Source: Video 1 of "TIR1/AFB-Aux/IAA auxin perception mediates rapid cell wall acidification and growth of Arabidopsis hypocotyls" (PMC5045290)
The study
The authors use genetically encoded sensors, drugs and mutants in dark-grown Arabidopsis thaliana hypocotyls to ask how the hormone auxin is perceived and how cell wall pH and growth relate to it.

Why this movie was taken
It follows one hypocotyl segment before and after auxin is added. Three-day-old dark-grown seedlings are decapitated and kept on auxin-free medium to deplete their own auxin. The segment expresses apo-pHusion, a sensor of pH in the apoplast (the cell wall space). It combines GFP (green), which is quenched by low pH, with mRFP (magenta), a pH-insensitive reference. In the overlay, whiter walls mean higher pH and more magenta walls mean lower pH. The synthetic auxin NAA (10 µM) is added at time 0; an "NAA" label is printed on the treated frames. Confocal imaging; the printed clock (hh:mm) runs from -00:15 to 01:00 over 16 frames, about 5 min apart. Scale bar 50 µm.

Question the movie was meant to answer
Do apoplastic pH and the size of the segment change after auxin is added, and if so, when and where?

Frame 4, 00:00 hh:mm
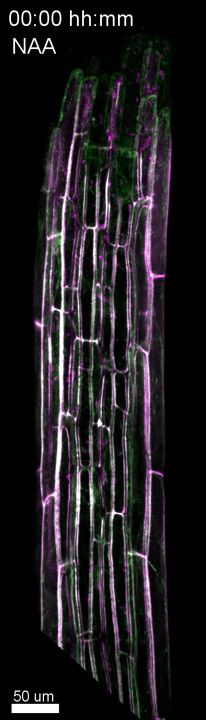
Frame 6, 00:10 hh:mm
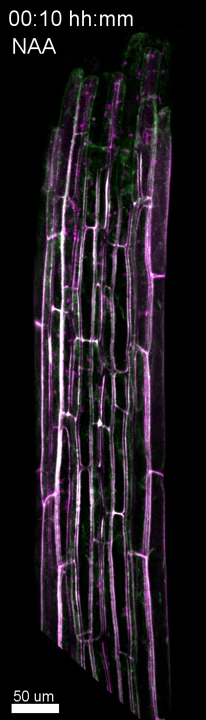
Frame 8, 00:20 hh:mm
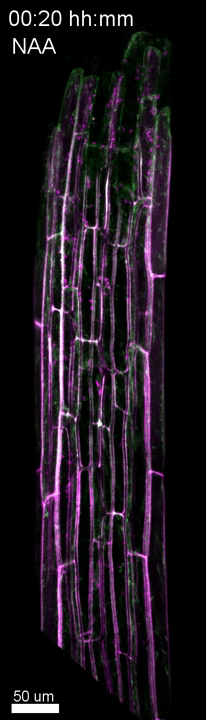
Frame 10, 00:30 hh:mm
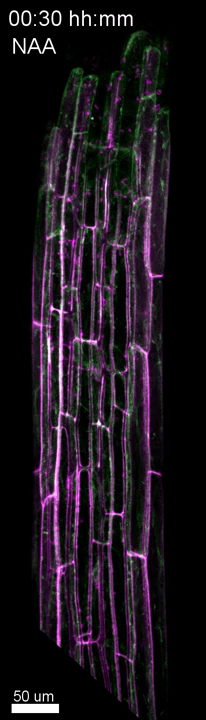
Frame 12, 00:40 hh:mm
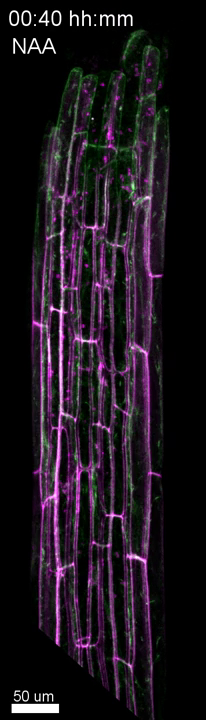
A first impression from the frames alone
Wall acidification spreads toward the cut end instead of appearing everywhere at once. Seen: walls in the far half lose GFP share first (tentatively at 00:05-00:10, clearly by 00:20), midway walls keep falling to about 00:35-00:40, and several near-cut walls keep GFP until 00:30 or later. NAA bathes the whole segment, so a simple dose response would not be expected to be ordered this way. Established: auxin moves basipetally through PIN and AUX1 carriers, and auxin competence varies along the hypocotyl. Inference: the order could reflect a developmental gradient of pump or receptor capacity, slower auxin build-up near the wound, higher wall buffering there, or a signal relayed between cells. A tilted, drifting focal plane is the main technical alternative. Which end was apical is not stated.

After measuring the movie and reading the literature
Walls near one cut acidify slightly later
In the one auxin-treated stem piece filmed, wall acidification was at least half done 20 minutes after auxin in 60 of 65 wall pieces far from the cut but in 33 of 60 nearer it, a lag of about 2.5 minutes whose cause is untested and which ran the other way in the one comparison movie with another drug.

Auxin makes hypocotyl cell walls acidic before they grow. The first reader saw acidification arrive first far from the cut and last beside it. The tests that would give this a cause, a mock-treated segment, a second auxin segment and a record of where the drug was added, cannot be run from these files, and the only comparable movie came out against a general rule: under fusicoccin the cut end acidifies first.

Within the one auxin segment an order is present but small. I followed 173 wall pieces; 125 of the 145 below the torn region had enough signal to time. Twenty minutes after auxin, 60 of 65 far pieces had completed half of their main drop, against 33 of 60 nearer the cut; five minutes later the counts were nearly level, 58 and 51. The interpolated lag is about 2.5 min over roughly 330 µm, below the 5 min frame interval. The order holds in all three columns of the segment, in green alone and after allowing for red loss, brightness and amplitude.

Several measurements narrow the claim. This is a nearly shared step, not a slow front. The early change at 00:05 is graded in size, not in time. A weak tilt of the same sign precedes auxin, and red falls most near the cut, so imaging contributes. At the torn end 17 of 18 pieces show no clear drop at all, which fits damaged cells rather than late ones. Cross-wall movement is mixed and does not settle the growth order.

What causes the lag is untested. The drug could be pipetted on during imaging, about 50 µl onto segments between agar and glass, so uneven arrival is the simplest reading of two movies with opposite orders; I give it, with cut-end damage, about 50%. An auxin-specific weakness near the cut remains possible; general failure of pumping there is unlikely, since fusicoccin acidifies the cut end well.

The nearest paper is the source itself. It reports one onset per segment, 20.11 ± 5 min, a spread larger than this lag. Figure 2B probably plots this segment, but its script discards position. Figures 3 to 5 and the Figure 3 supplement show no axial onset. What is left as new is a small axial lag and amplitude gradient in one segment. Imaging several segments each minute, with the drug added from either side and a mock, would decide.

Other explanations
1. Competence or wound gradient (cells near this cut respond later and less to auxin): about 22%. For: amplitude is graded the same way. Against: in the fusicoccin movie the cut-end walls drop strongly and first, so a general limit on pumping or buffering near a cut is unlikely; an auxin-specific deficit stays possible. Needed: several NAA segments and both ends; cannot be run here.

2. Polar transport of NAA or a relayed signal: about 8%. For: NAA is a substrate of efflux carriers and the imaged end is probably apical (protocol images 'the apical region'). Against: NAA also enters by diffusion and the lag is below one frame. Needed: transport inhibitor or auxin reporter; cannot be run here.

3. Imaging (drift, bleaching, bleed-through, green cell interiors near the cut): about 20% as the whole cause. For: red falls over time, most near the cut; a tilt of the same sign before NAA; green interiors. Against: the order survives green alone, control for red loss, brightness and amplitude, and the pieces with least red loss. Needed: mock movie; not available.

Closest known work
Nearest: PMC5045290 (source, opened): same movie, same 20 min drop; differs only in giving one onset per segment. Left as new: a lag of about 2.5 min and an amplitude gradient along one segment, and the opposite order in the fusicoccin movie.

PMC5798589 (protocol, opened): same assay; images the apical region, 5 z-sections, about 50 µl pipetted; growth in the upper half; no axial onset in the passages read.
PMC8549421 (opened): hypocotyl wall pH after 15 min NAA, pooled cells, end-point.
PMC6651120 (opened): same kind of segments; rapid growth is sub-apical; no pH map.
PMC10414970 and PMC13384898 (search abstracts only): pH profiles in roots.
Only open-access titles and abstracts were searched.

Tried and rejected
- Half-time of the whole drop: the graded 00:05 step pulls some far bands to 5-9 min; replaced by the main drop.
- Normalised traces in torn-end bands: amplitude about zero; excluded and counted separately.
- Growth by band shift: failed in the lowest band. Cross-wall tracking: mixed, M247, M356 and L216 poor; my earlier use of it as support is withdrawn.
- Saturation as cause: rejected. Brightness, amplitude and red loss as cause: rejected.
- AreaKymo as a spatial kymograph: rejected from the script.
- Placebo intervals: late ones near zero, but -00:10 to -00:05 shows a weak tilt, so not all placebos are clean.
- Positive control: the same kind of measurement finds an order, of opposite sign, under fusicoccin.

